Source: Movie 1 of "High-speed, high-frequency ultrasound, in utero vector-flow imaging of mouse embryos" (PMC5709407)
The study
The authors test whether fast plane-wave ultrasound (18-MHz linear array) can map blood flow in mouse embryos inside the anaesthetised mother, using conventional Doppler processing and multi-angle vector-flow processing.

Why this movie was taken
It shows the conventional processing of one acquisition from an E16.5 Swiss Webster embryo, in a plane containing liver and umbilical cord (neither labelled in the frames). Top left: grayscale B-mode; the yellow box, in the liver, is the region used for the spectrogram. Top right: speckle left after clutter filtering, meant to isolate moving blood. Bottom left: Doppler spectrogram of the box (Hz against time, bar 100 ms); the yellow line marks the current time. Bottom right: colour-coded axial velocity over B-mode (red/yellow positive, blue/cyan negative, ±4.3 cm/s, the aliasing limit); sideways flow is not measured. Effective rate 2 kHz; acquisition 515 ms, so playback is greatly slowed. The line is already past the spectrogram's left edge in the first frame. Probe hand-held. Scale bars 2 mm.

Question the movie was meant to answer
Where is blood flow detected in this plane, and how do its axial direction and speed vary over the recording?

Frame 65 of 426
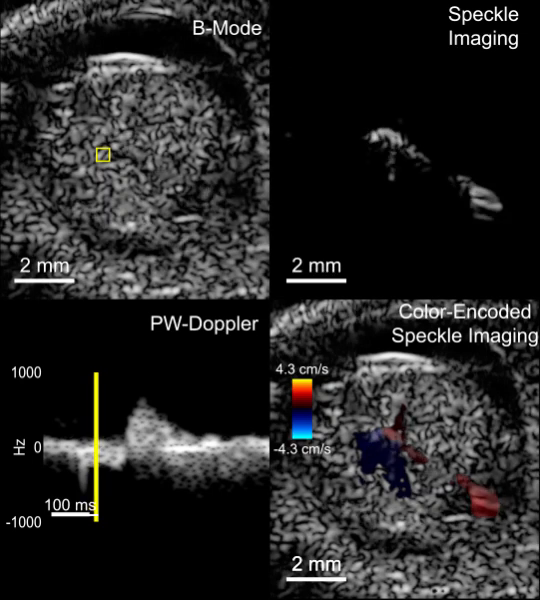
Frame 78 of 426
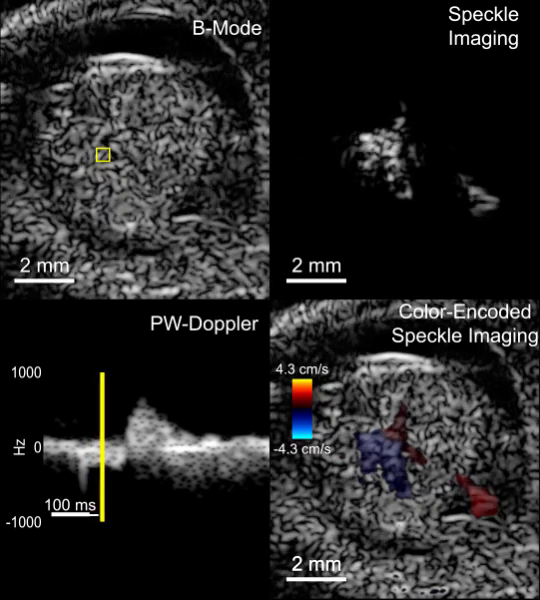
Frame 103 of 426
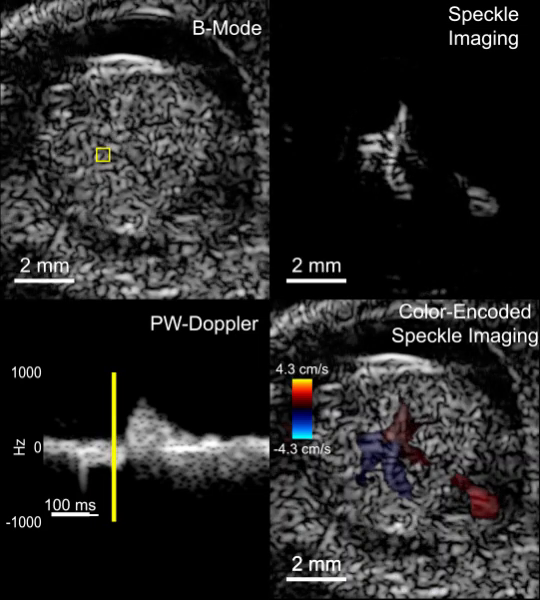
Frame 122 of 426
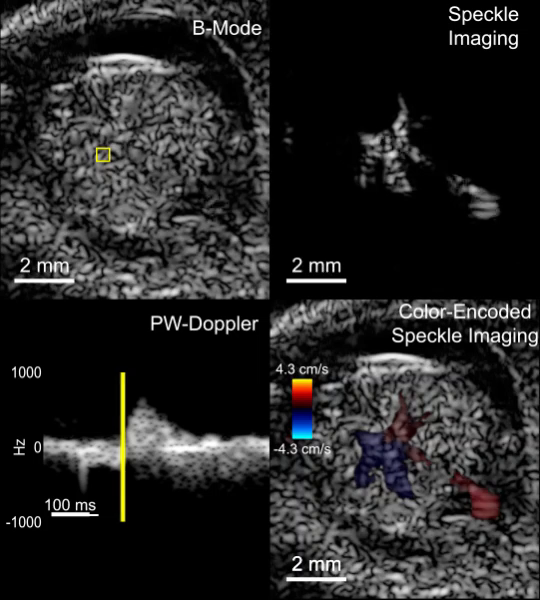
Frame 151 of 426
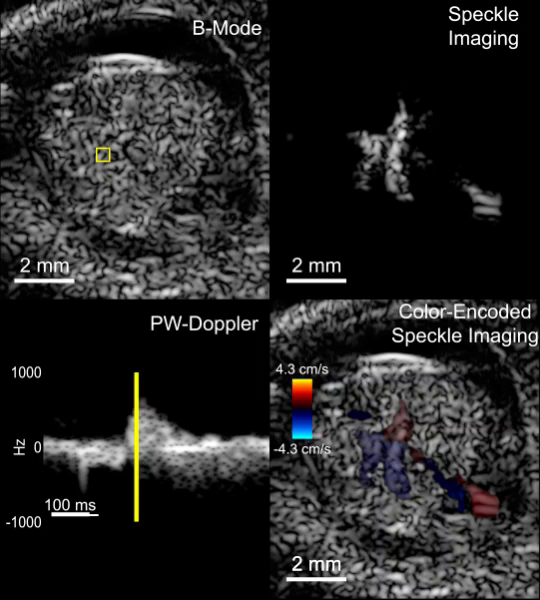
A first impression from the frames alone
One full to-and-fro swing in a branched liver vessel set, with opposite signs on the two sides of the junction. Seen: both limbs are slowly negative (about 49-151) while the spur is positive, so blood leaves the crest. The limbs then turn positive (about 157-170) and the spur negative (about 177-187), so blood converges on the crest. A rigid shift of the liver would give one sign everywhere, so this is better evidence of blood reversal than a single gate. Known: veins near the heart can swing with atrial and ventricular activity. Inference: the limbs are probably hepatic or ductus venosus-linked veins exposed to cardiac pressure, not steady umbilical supply branches. The negative phase of nearly 90 ms in the spectrum is long for a simple atrial wave, so depressed cardiac function or prolonged filling is possible. Squeezing of the liver could contribute.

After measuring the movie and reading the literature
Liver vessel flow reverses around each side of a junction
In the single heartbeat recorded from one anaesthetised mouse embryo, blood in branching liver vessels moved out of their meeting point for about a tenth of a second and then back towards it; the source paper already shows this, and suggests, without a test, that the upper heart chambers contracting may be the cause.

What is missing comes first. There is one swing, in one embryo, with no ECG, no heart in the plane and no vessel labels. The flow pattern can be checked here; its cause cannot.

The pattern is real. Two liver limbs carry downward flow while the spur above their junction carries upward flow; then both reverse. Right limb and spur have opposite signs in 215 frames and the same in one; left limb and spur, 151 and one. Looser thresholds add up to 21 same-sign frames, stricter ones none. The right limb fills early, the left limb mostly after f104, and the spur turns about 15 ms after the limbs. So blood leaves a junction for about 100 ms, then converges on it for longer.

Tissue motion does not produce the signs. Limb and spur tissue move the same way, by 25-80 microns, while the gate spectrum implies 300-470 microns of blood travel. One measurement goes the other way: limb and spur tissue separate slightly in the outward phase and approach in the inward phase, more than vessel-free pairs do. Liver squeezing may contribute, or flowing speckle may contaminate the tracking.

The timing suggests the heart. The vessel root turns about 100 ms, and the right limb about 85-95 ms, before the umbilical artery lights up; the left limb lags. The umbilical vein and crest weaken in that interval without reversing. In the heart recording, flow in the heart begins about 100 ms before the arterial rise, but the authors label a point in that period early systole, so it is weak support. I infer a backward atrial wave followed by systolic drainage, the ordinary hepatic-vein sequence. Portal branches fit the signs as well.

The source paper already has this. It describes a temporary reversal in late diastole, possibly due to atrial contraction, and a change of direction in systole. Arrows in Fig 4b and 4c point out of, then into, the junction.

Depressed function is untested. Fig 3c has a second spike about 485 ms after the first: 124 beats per minute by its bar, 142 if rescaled to the stated duration, against the 200-250 the paper quotes. A slow beat may stretch every phase without failure. In E15.5 mice, ductus a-wave reversal and umbilical venous pulsation were used as failure signs, but hepatic veins reverse normally in adults.

The deciding test is unfiltered tissue velocity over several beats, with ECG and labelled vessels. The finding is real, probably cardiac, and already published; only the re-measurements are new.

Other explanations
1. Rigid tissue or probe motion: <3%. Limbs and spur share a tissue direction in the main outward and inward windows while blood directions oppose.

2. Squeezing/stretching of liver: about 12% as main cause. Evidence FOR it: limb-spur separation grows 1.1-1.5 px in f45-105 and shrinks 1.2-1.3 px in f181-261, the same sense as the blood, and more than in vessel-free pairs (left +0.5 and -0.5 px; right -0.2 and 0.0 px). Against: 40-50 microns is several times less than blood travel, and growth falls to 0.2-0.3 px in f105-155 while outward flow continues. Blood speckle leaking into the tracked blocks could itself cause part of it. Unfiltered tissue velocity was not available, so this is not closed.

3. Portal/umbilical branches filled before systole and drained during it: about 15-20%. Explains the opposite signs equally. Against: limbs show no outward filling after f365, although slow flow may be below the filter.

4. Aliasing or filter ringing: <5% for the swing. Speeds are far below 4.3 cm/s, and the authors' multi-angle vectors agree in direction (Fig 4), though from the same raw data. The brief opening spike may still be tissue jerk.

5. Depressed cardiac function: compatible, not tested; see novel_case.

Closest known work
Nearest: PMC5709407 (source, opened): same data, same reversal, same tentative atrial reading.

PMC4227466 (passages opened): E15.5 mouse; ductus venosus A-wave reversal and umbilical venous pulsations used as signs of abnormal flow/congestive failure. Same species and kind of event; not a branched liver map.

PMC11576717 (passages opened): hepatic veins normally show a retrograde A wave and antegrade S wave. Same sequence; adult human.

PMC5863249 (passages opened): ductus venosus, inferior vena cava and hepatic veins meet in a venous vestibulum; reversed ductus a-wave marks compromise. Human fetus.

PMC5558314: search listing only, not opened.

Left as new: only the counted sign opposition, the tissue-tracking check and the umbilical-vein dip, all re-measurements of published data. My ten searches are not a complete literature review.

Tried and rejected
Tracked B-mode blocks with imposed-shift controls (0.3, 1.5 px recovered) and vessel-free pairs: motion does not set the signs, but strain partly follows the blood. The block at the vessel root was not used: it holds the drawn yellow box and tracked worst (correlation down to 0.83). Converting overlay colour to cm/s failed, so speed comes from the spectrogram. A ratio measure of umbilical-vein colour showed only a weak dip (0.63 to 0.56-0.60 at f121-141), so I checked grey dependence. Arrowheads in Movie 2 were unreadable; directions rest on Fig 4. No second full swing found. A check failed for memory and was rerun as 37.

